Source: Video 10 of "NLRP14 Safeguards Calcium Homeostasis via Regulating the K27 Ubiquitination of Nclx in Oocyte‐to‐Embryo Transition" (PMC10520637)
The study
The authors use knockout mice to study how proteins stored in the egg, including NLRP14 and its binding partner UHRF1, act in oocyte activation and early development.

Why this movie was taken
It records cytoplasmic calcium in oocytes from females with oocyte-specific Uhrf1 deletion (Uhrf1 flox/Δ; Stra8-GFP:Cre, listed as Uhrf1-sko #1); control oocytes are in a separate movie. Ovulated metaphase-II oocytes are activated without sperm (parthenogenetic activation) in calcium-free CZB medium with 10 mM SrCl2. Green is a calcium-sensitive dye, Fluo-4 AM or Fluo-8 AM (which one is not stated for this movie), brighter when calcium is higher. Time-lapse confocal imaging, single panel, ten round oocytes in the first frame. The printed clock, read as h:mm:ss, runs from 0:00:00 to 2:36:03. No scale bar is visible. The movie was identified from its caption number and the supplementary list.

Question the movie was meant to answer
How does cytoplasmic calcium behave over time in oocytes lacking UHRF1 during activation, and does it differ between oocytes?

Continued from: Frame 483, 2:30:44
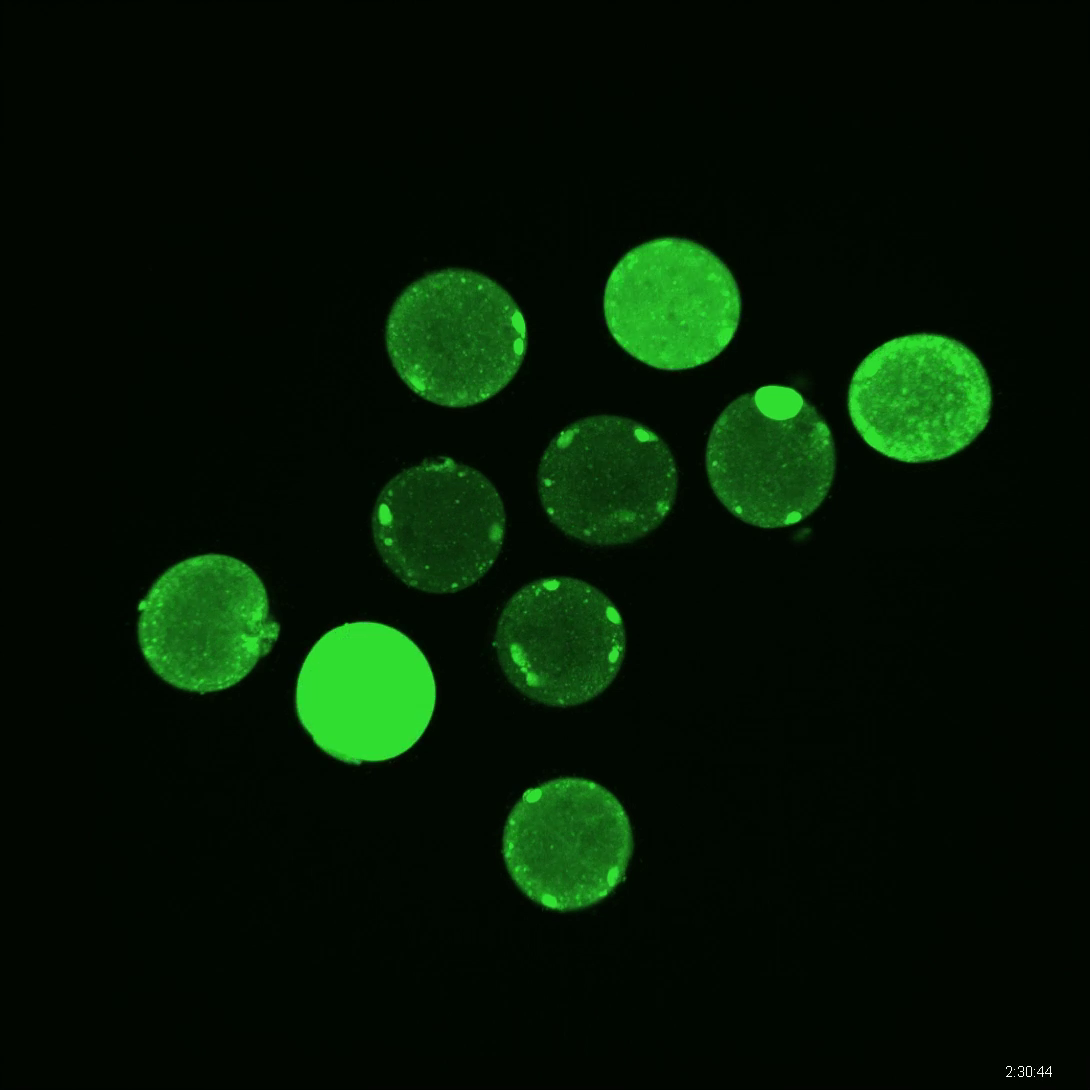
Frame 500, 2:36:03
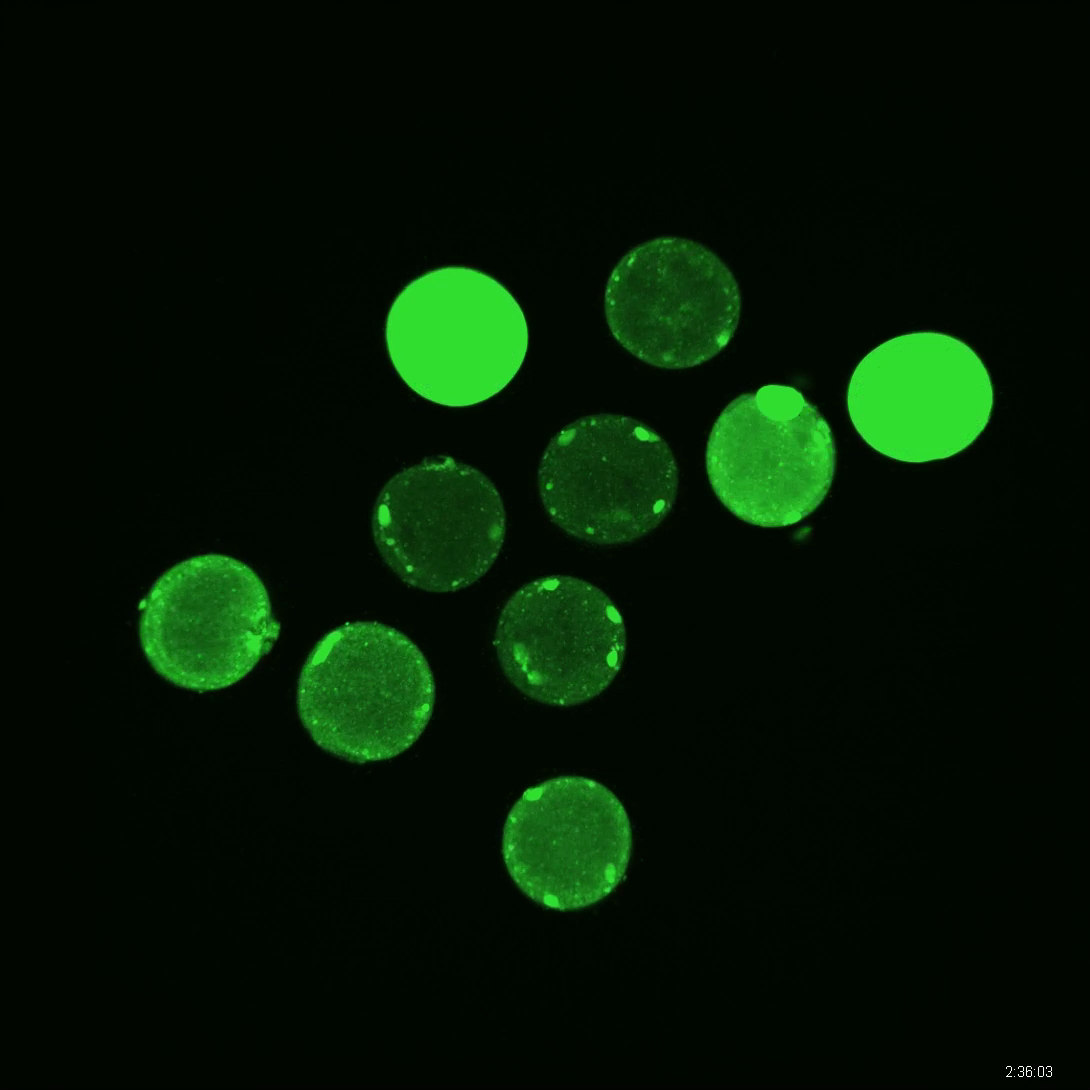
At the end of the recording these UHRF1-lacking eggs still release and reload their stores. The top-right egg clears by 2:32:36, and the lower-left fades slowly, then falls within 38 seconds. The leftmost saturates at 2:32:18 and recovers by 2:35:06. Its large discharges are now about 14, 18, 22 and 27 minutes apart, so refilling by SERCA and strontium entry is probably slowing. Its lobed knob brightens and dims with it, still favouring shared cytoplasm.

The top-left and rightmost eggs discharge together again at 2:35:06, after firing about two to three minutes apart near 2:05 and 2:20. Similar refilling times could explain this, as the top-right egg between them stays low. The capped egg then rises moderately. The central egg's left-hand neighbour has stayed silent since 2:14:28.

UHRF1 is therefore dispensable for repeated release and recovery, but strength and timing differ widely between eggs. Whether its loss alters them needs the controls. The leftmost egg's knob may be a second polar body, but without a DNA or membrane label completion of meiosis is not shown.

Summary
These UHRF1-lacking mouse eggs, resting at 0:00:00, repeatedly discharge and reload calcium stores under strontium. Strontium probably enters the egg and sensitizes IP3 receptors, so release becomes regenerative. The receptors then close, and SERCA, other pumps and mitochondria clear the cytosol.

The first egg fired at 0:02:11 and all ten had fired by 0:19:05, one after another. First transients lasted from about three to 55 minutes. Eggs with normal UHRF1 can also stay high for up to an hour under strontium before oscillating (PMC7846092).

Eggs then cycled out of step, each making 8–13 transients in 2 h 36 min. Later transients lasted mostly one and a half to three and a half minutes. From about 0:59, discharges that saturated the signal appeared in one egg, then in five, while intervals lengthened from roughly 5–10 minutes to 14–30. Release and recovery continued to the end, although the rightmost egg kept a raised floor between peaks. Because Fluo dyes also respond to strontium, the signal is not purely calcium. Two first polar bodies burst near 0:48–0:49. One egg probably began extruding a second polar body, but exit from meiosis is not shown.

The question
UHRF1-lacking eggs produce repeated transients, and the eggs clearly differ in onset, duration, interval and strength. UHRF1 is therefore not required for oscillation.

The paper's control movie suggests that its loss makes cycling earlier and more frequent. There, one of ten eggs never fired, the others started at about 12–30 minutes (median 19), and eggs made 0–9 transients (median 4.5). Here the median start is 10 minutes and the median count 12. Eight eggs from the second mutant female lie between: starts at 8–17 minutes and 1–12 transients (median 8.5). The growing peaks and lengthening intervals also occur in controls, so they are not specific to UHRF1 loss. This is one movie per group, and dye loading, egg age or batch could contribute. Saturation and dye loading prevent true amplitudes.

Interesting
1. Spikes grew while intervals lengthened; the leftmost egg's gaps rose from 11 to 14, 18, 22 and 27 minutes. Stores may overload with strontium and take longer to refill. I am confident of the slowing. I am less sure of the growth, because resting signal also rises, even in the control egg that never fired, so dye or strontium accumulates. Relative to each egg's own floor, unsaturated peaks still rose from about 1.5–1.9-fold to 2.5–3-fold. Ratiometric imaging, with thapsigargin or ionomycin to measure store content at set times, would test this.

2. The top-left and rightmost eggs fired within about 40 seconds of each other near 1:18, 1:29, 1:40, 1:53 and 2:35, but two to three minutes apart near 2:05 and 2:20. The separated central and lowest eggs also kept nearly the same lag, one to three minutes, for six cycles. Similar refilling times are likelier than signalling. Confidence is low. Isolated eggs and shuffled spike times would test it.

3. Two structures could be mistaken for each other. The right-hand neighbour's cap is probably its first polar body, because the same body sat there, dim, from 0:00:00; it flattened, then filled with dye from about 1:41. The leftmost egg's cap is the better candidate for a second polar body: it arose at a dim cortical zone with a notch after about 1:08, then rounded up to about a quarter of the egg's diameter by 1:43. Confidence is moderate for the first and low for the second. DNA, spindle and membrane imaging would decide.

